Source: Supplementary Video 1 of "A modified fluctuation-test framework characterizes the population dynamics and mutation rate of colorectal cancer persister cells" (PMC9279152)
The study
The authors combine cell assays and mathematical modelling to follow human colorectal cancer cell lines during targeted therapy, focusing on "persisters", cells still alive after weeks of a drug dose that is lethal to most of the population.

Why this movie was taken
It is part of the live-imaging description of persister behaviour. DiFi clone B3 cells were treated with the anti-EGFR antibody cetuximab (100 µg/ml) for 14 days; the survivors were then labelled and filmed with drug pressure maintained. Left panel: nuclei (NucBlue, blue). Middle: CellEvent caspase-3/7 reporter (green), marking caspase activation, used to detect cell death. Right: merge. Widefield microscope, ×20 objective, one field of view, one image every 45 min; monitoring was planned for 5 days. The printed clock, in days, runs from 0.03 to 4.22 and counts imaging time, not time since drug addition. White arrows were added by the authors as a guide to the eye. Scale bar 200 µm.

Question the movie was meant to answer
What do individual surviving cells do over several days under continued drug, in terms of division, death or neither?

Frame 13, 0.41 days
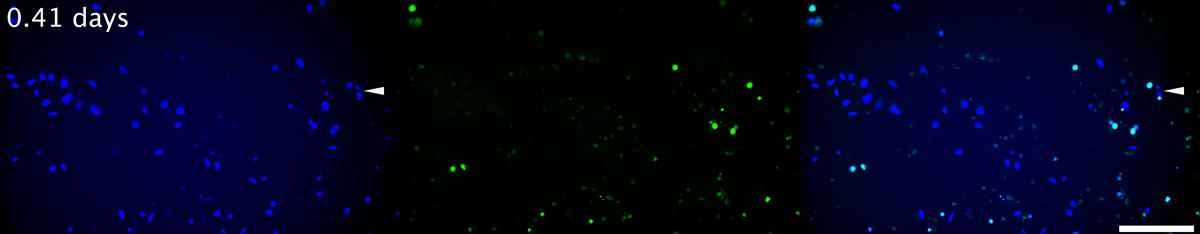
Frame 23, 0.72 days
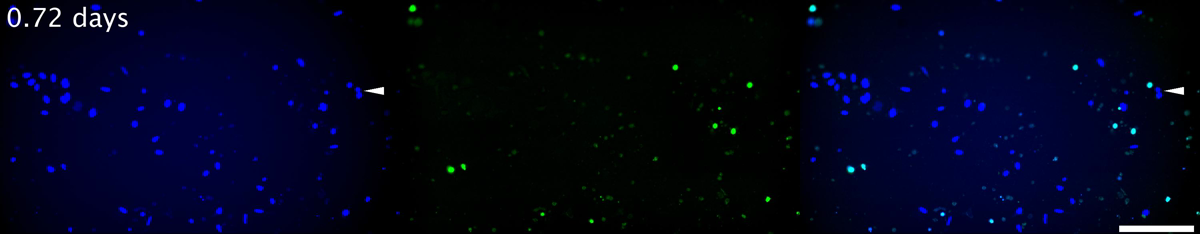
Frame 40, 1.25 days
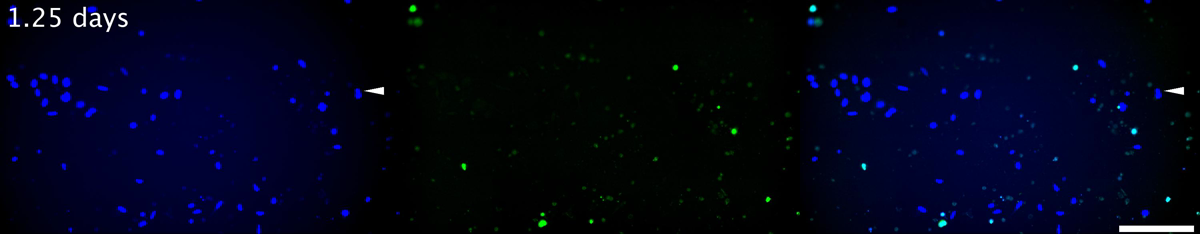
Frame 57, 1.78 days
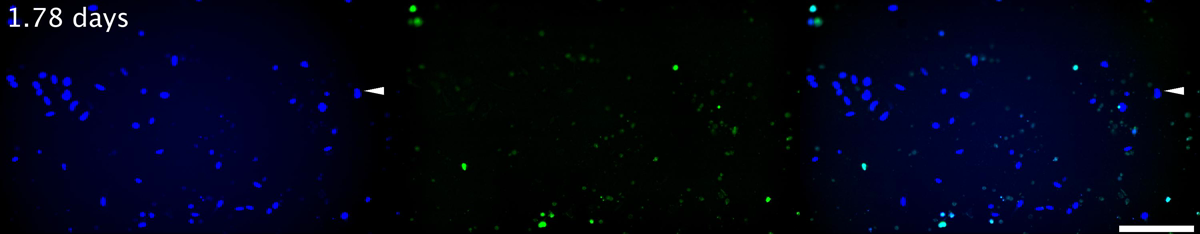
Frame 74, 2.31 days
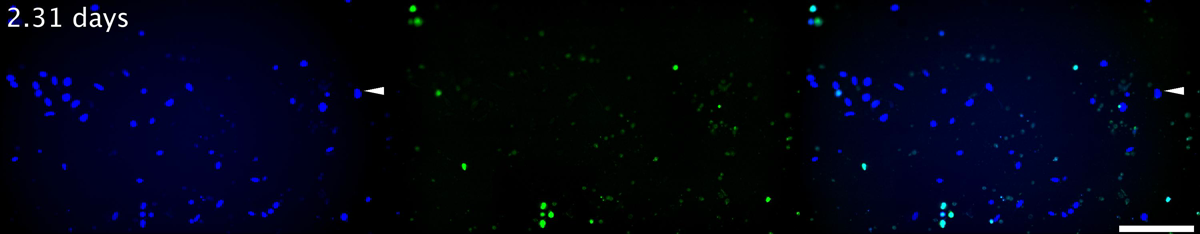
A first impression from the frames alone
Living persisters may carry or engulf the remains of dead neighbours. In the close-up, faint positive bodies on empty ground hold their positions to within about 2 µm from frame 4 to the end. A similar compact body within the cluster instead shifts gradually by about 25 µm (read from the scale bar). A second probably shifts about 40 µm, though its identity between frames 66 and 104 is less certain. Around frames 50-58 this second body sits at the blunt end of a faint, tapered, cell-like profile. Debris that moves only where living cells are suggests that cells drag it or have taken it up. Epithelial cells are known from other work to clear apoptotic bodies as non-professional phagocytes. If persisters do this, dead neighbours could feed them or change their signalling during EGFR blockade. The notes treat moving bodies only as drifting debris. The alternative is a living cell with weak reporter or autofluorescence.

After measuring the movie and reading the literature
Surviving cancer cells may shift nearby dead-cell debris
In drug-treated colorectal cancer cultures, small remains of dead cells mostly stay put on empty ground but more often shift when a surviving cell is beside them; whether survivors push, hold or swallow them cannot be seen.

What speaks against the finding comes first. Of the two moving bodies named, one survives checking. The second lies on a living nucleus in frames 57-91, and a compact body reappears on the other side; it may not be the same object. The tapered profile beside it is mostly that nucleus showing faintly in green. Uptake cannot be tested in widefield images without a membrane marker.

DiFi clone B3 cells that survived two weeks of cetuximab share the dish with many small caspase-reporter-positive bodies, probably remains of cells that died before filming. Body 1, inside the cluster, moves about 20 µm in two bursts.

Across the movie, 7 of 16 bodies usually within 27 µm of a live nucleus moved more than 5 µm, against 6 of 77 away from cells (p=0.001). By eye, three or four of the seven touch or cross a nucleus and may be tracking switches. Bodies never on a nucleus give 3 of 10 against 4 of 70 (p=0.04). In DiFi clone B6 the counts are 21 of 38 against 7 of 44 (p=0.0004), but 6 of 19 against 6 of 41 after the strict filter (p=0.17). The two WiDr movies have too few bodies near cells to test. Artificial still spots near nuclei rarely appear to move in the same pipeline: 0 of 55 and 3 of 56. So proximity matters, with modest strength. Some bodies far from any nucleus also move, often clumps or shrinking corpses.

Carrying or nudging? Average coupling to the nearest nucleus is weak (slope 0.12 and 0.19, against 0.41 and 0.51 for green peaks on nuclei), and some bodies moved when a cell came unusually near, which suggests nudging. But in B6, 9 of 25 body-nucleus pairs travel together, more than the 2.6 expected by chance (p=0.0002); in the main movie 2 of 9 do, which is not more than chance (p=0.28). Sticking to, or uptake by, a minority of cells stays open.

The paper uses these movies only for divisions, deaths and growth rates: Extended Data Fig. 3, Rebuttal Figure 2, the Methods and the supplement passages say nothing of debris movement. Engulfment of neighbours by therapy-surviving tumour cells is published (PMC9632905), as is uptake of apoptotic neighbours by surviving epithelium (PMC13181137). What is left is a modest association in two fields of one cell line.

Verdict: movement near cells is partly confirmed; contact displacement is likeliest (about 65%); uptake is untested. Confocal imaging with a membrane dye and a pH-sensitive corpse label would decide.

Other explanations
1. Sustained carrying by adhesion or uptake in some cells, about 20% as the main cause. For: among body-nucleus pairs whose nucleus moved >8 µm, comoving pairs were 9/25 in DiFi B6 against 2.6 expected by chance (p=0.0002); DiFi B3, the main movie, 2/9 against 1.1 (p=0.28). Green peaks on nuclei reach only 4/14 and 16/31, so this count does not separate carrying from pushing. By eye, B6 (122,162) keeps pace with a nucleus, frames 75-135, and (284,124) sits above one, frames 34-109. Against: mean coupling slope 0.12 and 0.19 versus 0.41 and 0.51 for peaks on nuclei; body 1's offset changes from 19-28 to 13 µm. Uptake itself is untested: no membrane, no depth.
2. Track switching with weak nuclear green or between neighbouring bodies, about 15% as the main cause. It affects 3-4 of the 7 main movers: body 2, (57,103), (219,211), probably (357,94). Against: 3 movers never on a nucleus remain, and the static-spot control; that control does not model merging or splitting debris.
3. Stage drift: rejected; 1.5-2.3 µm per axis at most, removed.
4. Weakly caspase-positive or autofluorescent living cells or granules: not excluded per body. Blue/green ratios of movers and still bodies are close (0.78 versus 0.66; 0.58 versus 0.48), but movers are slightly higher in both. Sublethal caspase activity in persisters is published (PMC12717002).
5. Dead cells settling or shrinking: several far movers are clumps or shrinking corpses, so some movement needs no living neighbour.

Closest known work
Nearest: PMC9632905 (opened, passages): doxorubicin-senescent tumour cells engulf neighbours by live imaging, mostly untreated live prey; dead-cell uptake mentioned as possible. Same: therapy survivors interacting with neighbours. Differs: breast cells, chemotherapy, engulfment shown directly.
PMC13181137 (opened, passages): surviving prostate epithelium takes up apoptotic neighbours after castration and changes state; normal tissue, direct evidence.
PMC6695441 (opened, passages): non-professional phagocytosis in 21 normal cell lines; cites cancer cells engulfing dead cells, including rectal carcinoma.
PMC12717002 (opened, passages): sublethal caspase activity in persisters.
PMC10453162 and PMC2195451 (moving cancer cells displacing beads): abstracts only.
Left as new: only the proximity-linked movement of debris around cetuximab-surviving DiFi cells, in two fields of view. No such report appeared in 9 searches of openly licensed titles and abstracts.

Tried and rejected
First tracking run gave no output, rewritten. Within-body near/far comparison p=0.10 in both DiFi movies. Strict B6 near/far comparison p=0.17; long comotion in the main movie p=0.28. Intermediate bodies (near 2-30% of frames) also moved, 5/21 and 13/29. Corpses with a seen death: main 5 tracks, one near live nuclei, 7.1 µm; the remains at (70,82) moved 1.1 px in frames 102-135, so death followed by transport was not shown here. In B6, of ten such tracks three moved 11-14 µm or more close to nuclei plus one 22.5 µm, but they are bright, crowded and not all vetted. The 33 µm jump at (170,109) was not checked by eye and is not used. Not possible with these files: membrane, depth, pH or blocking tests.

